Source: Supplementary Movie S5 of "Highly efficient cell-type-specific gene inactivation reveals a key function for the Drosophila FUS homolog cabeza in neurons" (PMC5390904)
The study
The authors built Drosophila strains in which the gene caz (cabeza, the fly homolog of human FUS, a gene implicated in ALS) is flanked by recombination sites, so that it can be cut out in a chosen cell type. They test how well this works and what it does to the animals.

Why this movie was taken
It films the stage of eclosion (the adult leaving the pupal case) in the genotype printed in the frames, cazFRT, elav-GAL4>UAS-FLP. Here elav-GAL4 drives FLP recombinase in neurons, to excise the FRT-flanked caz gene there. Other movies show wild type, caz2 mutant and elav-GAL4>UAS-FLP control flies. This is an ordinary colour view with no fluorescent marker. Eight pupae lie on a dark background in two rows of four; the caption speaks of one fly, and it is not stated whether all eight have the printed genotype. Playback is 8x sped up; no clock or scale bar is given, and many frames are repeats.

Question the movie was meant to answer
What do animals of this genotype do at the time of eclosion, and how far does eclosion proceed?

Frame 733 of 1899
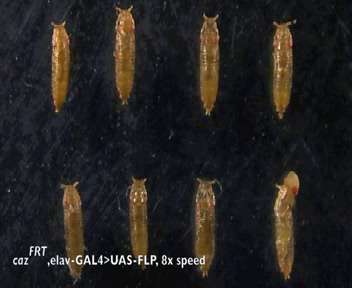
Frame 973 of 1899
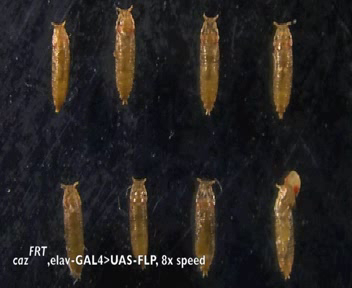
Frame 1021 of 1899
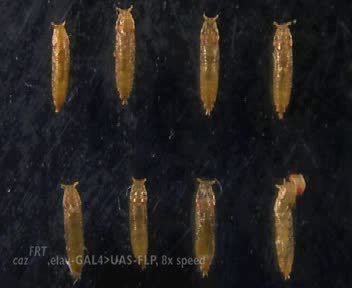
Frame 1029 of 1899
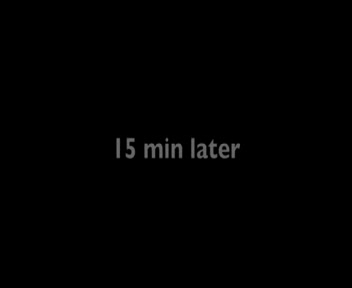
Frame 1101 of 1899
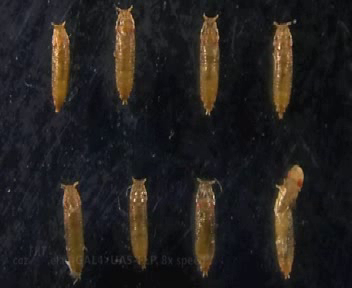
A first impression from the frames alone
Ptilinum-like pumping continues while forward travel nearly stops. Seen: the pale dome fills and empties about every 34 frames, yet the dome tip, near eye and trunk barely advance. The preceding interval had a similar rhythm and did produce travel. Known: ptilinum inflation and abdominal propulsion use different muscles, and inflation can persist without effective exit. Inference: the rhythm generator and head pressure are spared, while the step that turns pressure into thrust fails intermittently. This would narrow a 'weak neurons' explanation to one part of the programme, although a mechanical snag could look the same.

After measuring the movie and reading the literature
Mutant fly keeps pumping but nearly stops emerging
One fly labelled as lacking the FUS-like gene caz in its neurons keeps pumping at the mouth of its pupal case while its forward progress falls to about a tenth of the early rate; one whole-body caz mutant does the same, but normal flies also slow here and a hormone mutant that pumps without exiting is already published.

What could not be tested comes first. Only one fly of this genotype emerges on film (1 of 1; seven other pupae stay closed), no force or muscle activity is recorded, playback speed cannot be verified, and travel per cycle in the best-matched wild-type fly was not measured because its head leaves the image. The cause is therefore open.

What is seen is clear. A fly must get its head out and then pull the wider thorax through the opening. Between frames 733 and 1021 the head cycles every 32-33 frames. Forward eye travel falls from 0.93 and 0.62 to 0.08 px per 34 frames, and inflated-tip advance from 1.1 and 0.63 to 0.10 px per cycle, while excursion is 3.6-4.2 px, no smaller than before. Excursion does not predict advance (r = -0.16, 19 cycles). There is no cut inside the interval. The slowing is gradual, sideways displacement continues, and the cycle includes a tilt as well as extension.

The first reader inferred that head pumping is spared and thrust fails. The evidence is mixed. Trunk pixels follow the head in the stall (z 5.9; still pupa 1.0), with the same signal size as in the preceding, partly productive interval, which counts against lost trunk action. Yet that signal had already fallen by about 43% when travel first slowed. Passive fluid could also produce it.

Other films give context. Of two partly emerged caz2 pupae, one could be tracked: it pulses about every 8 frames with no net advance to the end of a film with captioned gaps, and its trunk pixels follow the head in 4 of 4 windows. Two of two wild-type flies and one of one driver control exit (checks sheets and 12-14). But one of the two wild-type flies also hardly moves inside its case for roughly six cycles before leaving, so slowing here is partly normal. A shorter period at exit (17-19 frames) is weakly supported.

I favour too little thrust per cycle at a normal bottleneck (50%), over a snag (20%), a late switch to exit peristalsis (15%) and normal variation (15%). The same genotype has fewer and misoriented dorsal abdominal muscles (PMC7190187), so muscle may contribute.

The source paper reports failed eclosion from motor incapability, without kinematics. Repeated ptilinum inflation without effective exit is published for eclosion-hormone loss (PMC7225733). What remains new is the measured fall in travel per cycle in one fly, with one supporting caz2 pupa: a new case of a known kind.

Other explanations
(a) Mechanical snag at the still-attached flap: about 20%. For: sideways motion continues while axial motion stops; travel resumes later. Against: one caz2 pupa stalls similarly. Neither excludes it.
(b) Late switch from head pumping to exit peristalsis: about 15%. For: exit begins around 1300 when the main period appears to fall to 17-19 frames, and EH-deficient flies pump without coordinated peristalsis (PMC7225733). Against: that period is weak (power 5.6 times median against 60 before; a 34-frame component remains) and near a 15-frame compression component seen in still pupae; trunk motion already follows the head in the stall.
(c) Normal variation: about 15%. For: in the right wild-type fly the profile inside the case barely changes over frames 188-236, roughly 6 cycles, and it still exits. Against: its head edge drifts outward on the kymograph (by eye); wild-type fly 2 advances 1.4 then 3.0 px per 8 frames; both exit within one film segment, whereas this fly needs a whole segment plus 15 min.
(d) Drift, repeated frames or splice: rejected. No cut in the interval; 8 of 474 near-identical kept pairs; still-pupa control negative.

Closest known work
Nearest: PMC7225733 (opened at passages). Eh-null flies rescued in Inka cells repeatedly inflate the ptilinum, open the operculum, often emerge partly and fail; abdominal contractions are sporadic, without wild-type rhythmic peristalsis. Same: pumping without effective exit. Differs: hormone mutant; here trunk motion is head-linked. Left as new: numbers for travel per cycle in one caz-targeted fly and one caz2 pupa.
PMC7190187 (opened at passages): same genotype loses and misorients dorsal abdominal muscles, offered as a likely contributor to failed eclosion; no eclosion kinematics in the passages read.
PMC6219715 (opened at passages): caz mutants fail to eclose from motor deficits; Xrp1 heterozygosity rescues.
PMC5390904 (source, opened). PMC12393706 and PMC5702315 (opened at passages): nothing closer found.

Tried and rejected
First mask lost the dome in most early frames; only its eye position and right edge were used. First caz2 tip threshold saturated at the window edge (85.0) and was replaced in a check. The middle caz2 tip is unreliable because forelegs cross it. SVD periods were dominated by travel in WT2 and S4, so no period is claimed there from SVD; WT2's autocorrelation at 8 frames is weak (r 0.17). The right wild-type fly's 4-frame fast-phase autocorrelation is at the lag limit and weak (r 0.23; SVD 5.8-6.4). Its in-case coupling is not claimed in the fast phase because the still region failed there (z 10.2); WT2's 660-750 control also exceeded chance (z 3.2). Components of 13-15 frames in S5 are not interpreted, because still pupae show 15. A check failed on memory. Comparison with S4 in seconds was rejected (labels 1x and 8x cannot be checked). Corrected from my first draft: the wild-type period is 2.6-3.2 s, the period halving at exit is weak evidence, and the right wild-type fly's near-standstill counts against a mutant-specific stall.

